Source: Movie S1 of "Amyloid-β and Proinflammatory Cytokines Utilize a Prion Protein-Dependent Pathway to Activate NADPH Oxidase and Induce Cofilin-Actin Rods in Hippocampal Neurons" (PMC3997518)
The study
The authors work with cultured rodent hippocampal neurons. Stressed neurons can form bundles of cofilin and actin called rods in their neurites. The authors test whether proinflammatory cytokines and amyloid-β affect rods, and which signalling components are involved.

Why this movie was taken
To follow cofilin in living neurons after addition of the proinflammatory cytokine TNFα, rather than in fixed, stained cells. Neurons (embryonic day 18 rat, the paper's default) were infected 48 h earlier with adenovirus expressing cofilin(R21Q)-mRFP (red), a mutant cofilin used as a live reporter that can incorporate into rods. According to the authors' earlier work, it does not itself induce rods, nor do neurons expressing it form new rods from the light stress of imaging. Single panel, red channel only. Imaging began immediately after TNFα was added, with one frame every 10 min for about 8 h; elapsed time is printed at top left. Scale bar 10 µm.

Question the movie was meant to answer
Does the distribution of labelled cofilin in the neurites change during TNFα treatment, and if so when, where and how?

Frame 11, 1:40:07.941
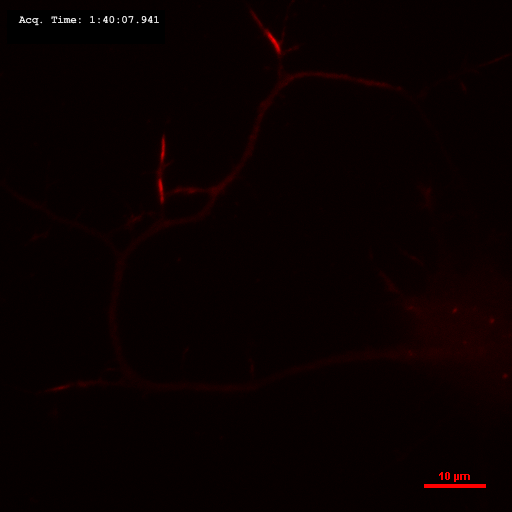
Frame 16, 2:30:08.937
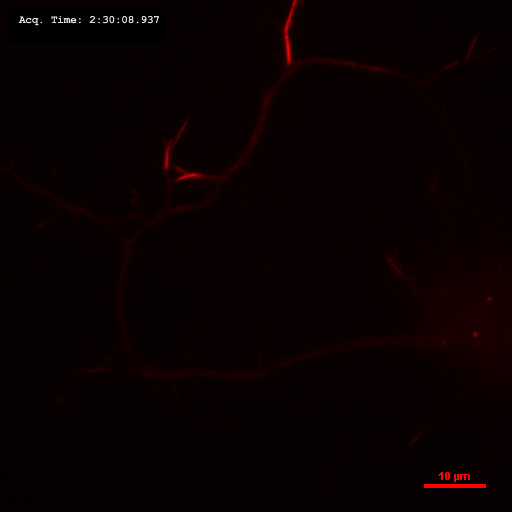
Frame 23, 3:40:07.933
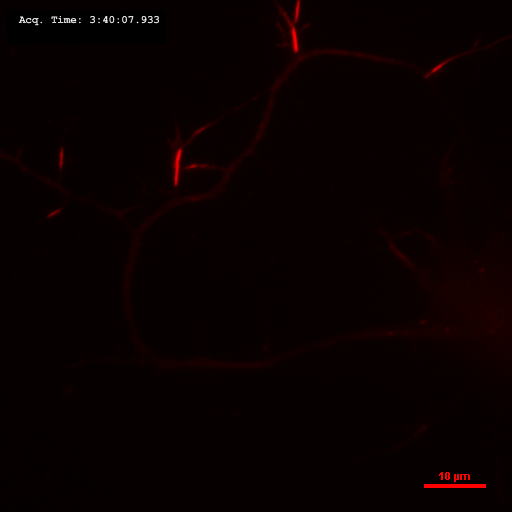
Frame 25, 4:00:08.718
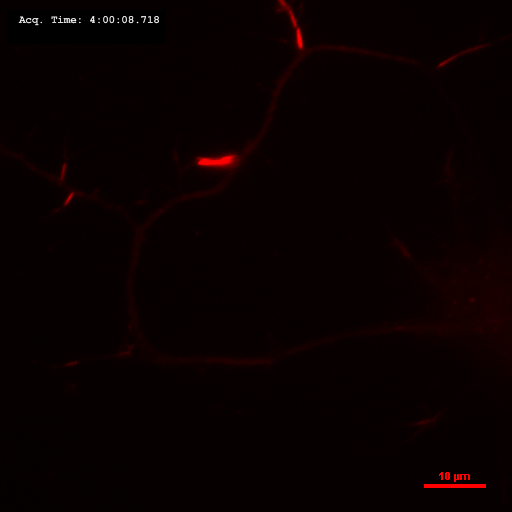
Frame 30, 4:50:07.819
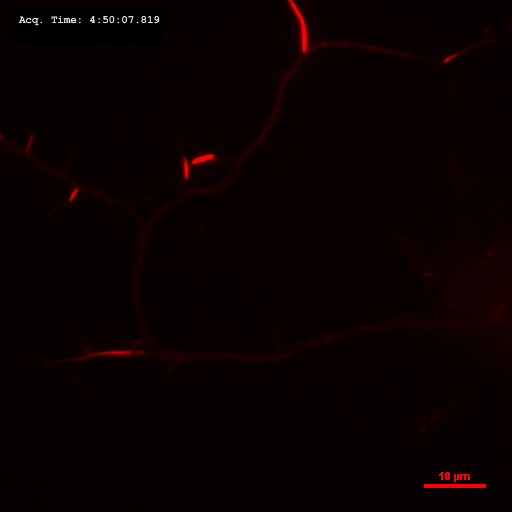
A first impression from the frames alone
Cofilin assemblies replace one another locally, with gain at one site coinciding with loss next door. Seen: at 1:50-2:00 the bright stretch passes from one far-cluster twig to its neighbour. At 3:50 the straight bridge segment vanishes as the adjoining fork fills. At 4:40-5:00 the left-hand neurite loses its inner segments as one appears farther out. At 7:00-7:10 the short arm of the V disappears while the longer arm stays and later lengthens. Inference: rods within one stretch of neurite may share a limited supply of cofilin or actin and coarsen, with larger ones growing as small ones dissolve. This would explain the change from many flickering segments to a few lasting rods without a change in the stress signal. Counter-evidence: small segments beside the lower-bend rod and on the left-hand inner twig persist, and the bridge twig and bridging branch both brightened at 3:40.

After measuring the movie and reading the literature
Neighbouring cofilin rods swap, but coarsening is unproven
In the one nerve cell filmed after an inflammatory signal, bright cofilin rods do appear as others nearby fade, but of five such events only one looks like a big rod gaining from a small neighbour, one runs the other way, and total rod material keeps rising overall.

What is missing comes first. With one neuron, one frame per 10 minutes and clipped red signal, no test here can follow a rod's identity or show cofilin passing between rods. There is no untreated film.

The first reader saw cofilin assemblies replacing one another locally and proposed coarsening, big rods growing as small neighbours dissolve. The replacements are visible: five events after splitting the bridge in two. The far cluster changes twigs, though the winning rod lies on the image edge. At the bridge, the twig empties as the neighbouring branch fills, with gain exceeding loss. Later a large bridge rod shrinks, 39.2 to 24.4, while a new twig rod grows to 12.5; the two then touch. The left neurite loses its upper inner rod before an outer one appears and its lower one after. Two rods meet as a V, whose short arm fades in place.

One of five events (the V) fits small-to-large transfer; one runs large-to-small; three show no readable size rule. Rod signal rises from 4.5 to 164 overall, with dips at frames 17-21 and 27-29. Five of six measured sites end higher than at frame 35, including two small rods near large ones; the V ends lower. Some evidence leans toward coarsening: fewer objects late and a larger largest one.

Neighbouring sites are anticorrelated (p=0.0003), but without frames of relocation or contact this is p=0.085 from four pairs. Local exchange is neither shown nor excluded.

Relocation fits two events by shape. Of two contacts, one gave a single body, but its signal jumped afterwards (32.5 to 47.0) and two parallel rods later reappeared, so apposition is as likely as fusion. The diffuse shaft dims in three of five windows, and the soma dims too before levelling, so supply from the neurite pool is plausible, not proven.

In Movie S2, after TNFα removal, the smallest rod of one measured neurite grows as two larger ones vanish.

The source paper already reports moving, transient rods, sequestration and a transient-to-stable change; the passages read report no merging or exchange. The nearest opened work, PMC3877059, saw one rod enlarge while others in different neurites shrank. What remains new is small: adjacent swaps under continuing stress, with one nearly balanced pair.

By eye, the Fig 7A 'untreated' panel resembles frame 8, 70 minutes after TNFα.

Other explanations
1. Local coarsening: about 12%. FOR: V, frames 40-44, short arm -1.8, long arm +2.3; object count is somewhat lower late (5-7 at fr 42-50 versus 7-9 at 26-32) and the largest object grows to 506 px. AGAINST: 1 of 5 events; event 3 reversed; small rods growing beside large ones; over frames 40-44 the bridge gains 9 and the bend about 5, so gain was not confined to the neighbour.
2. Local exchange of a shared pool without size rule: about 18%. FOR: event 3 sum near constant; p=0.0003 with all frames and a same-sign trend (p=0.085) without crossings; top/right, counted as remote but both on the distal segment, has -0.48, which would dilute the contrast. AGAINST: bend and top also gained about 10 each in frames 26-29; clipping; a broken-off fragment entering the twig would look the same.
3. Independent birth and decay (the authors' transient-ROS idea), coincidences picked by eye: about 15%. FOR: p=0.085; left-neurite losses and gains only loosely timed; left inner twig and right rod did not gain in frames 40-44. AGAINST: the matched sums in event 3.
4. Artefact: image edge explains part of event 1; focus may explain the V dip at 37-43; clipping limits every budget. It does not create event 2 or 3.

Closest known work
Nearest opened: PMC3877059 (passages), same reporter; after amyloid washout one rod enlarged while the others, in different neurites, shrank, read as a spontaneous rod. Left as new: the swaps here are between adjacent twigs while the stress continues, and one large-to-small pair (26-29) has a nearly constant sum.
PMC3997518 (source, passages): same film; moving, transient rods and cofilin sequestration.
PMC8635511 (passages): Dictyostelium rods, about 20% mobile after bleaching; argues against fast exchange, other cell and stress.
PMC6586355 (passages): actin networks compete for a limited pool; bead assay, not rods.
PMC9068697 (passages): cofilin-decorated filopodial bundles bend and move within seconds; unstressed.
PMC8534876, PMC9535683, PMC8119500 (passages, searched for fuse/merge/coalesce): no rod coarsening found.
PMC12154648 (abstract only): theory of assembly in a shared pool.

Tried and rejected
Fixed-budget coarsening: rejected as the main process, though the lower late object count and the V go its way. Distance-dependent anticorrelation: the test sees known relocations (p=0.0003, positive control) but gives only p=0.085 without them; 4 near pairs share regions, so power is weak and this is not a clean negative. Claim in my first version that the soma does not fall: withdrawn; it falls 27.8 to 22.1 by frame 30. Claim that rods generally slide, pivot and fuse: narrowed to 2 of 5 events compatible with relocation and 1 of 2 contacts giving one body. Mid-shaft trace discarded (bridge rod enters its window); Movie S2 neurite total discarded (soma glow). Could not be run: photoconversion, faster unsaturated imaging, untreated control.

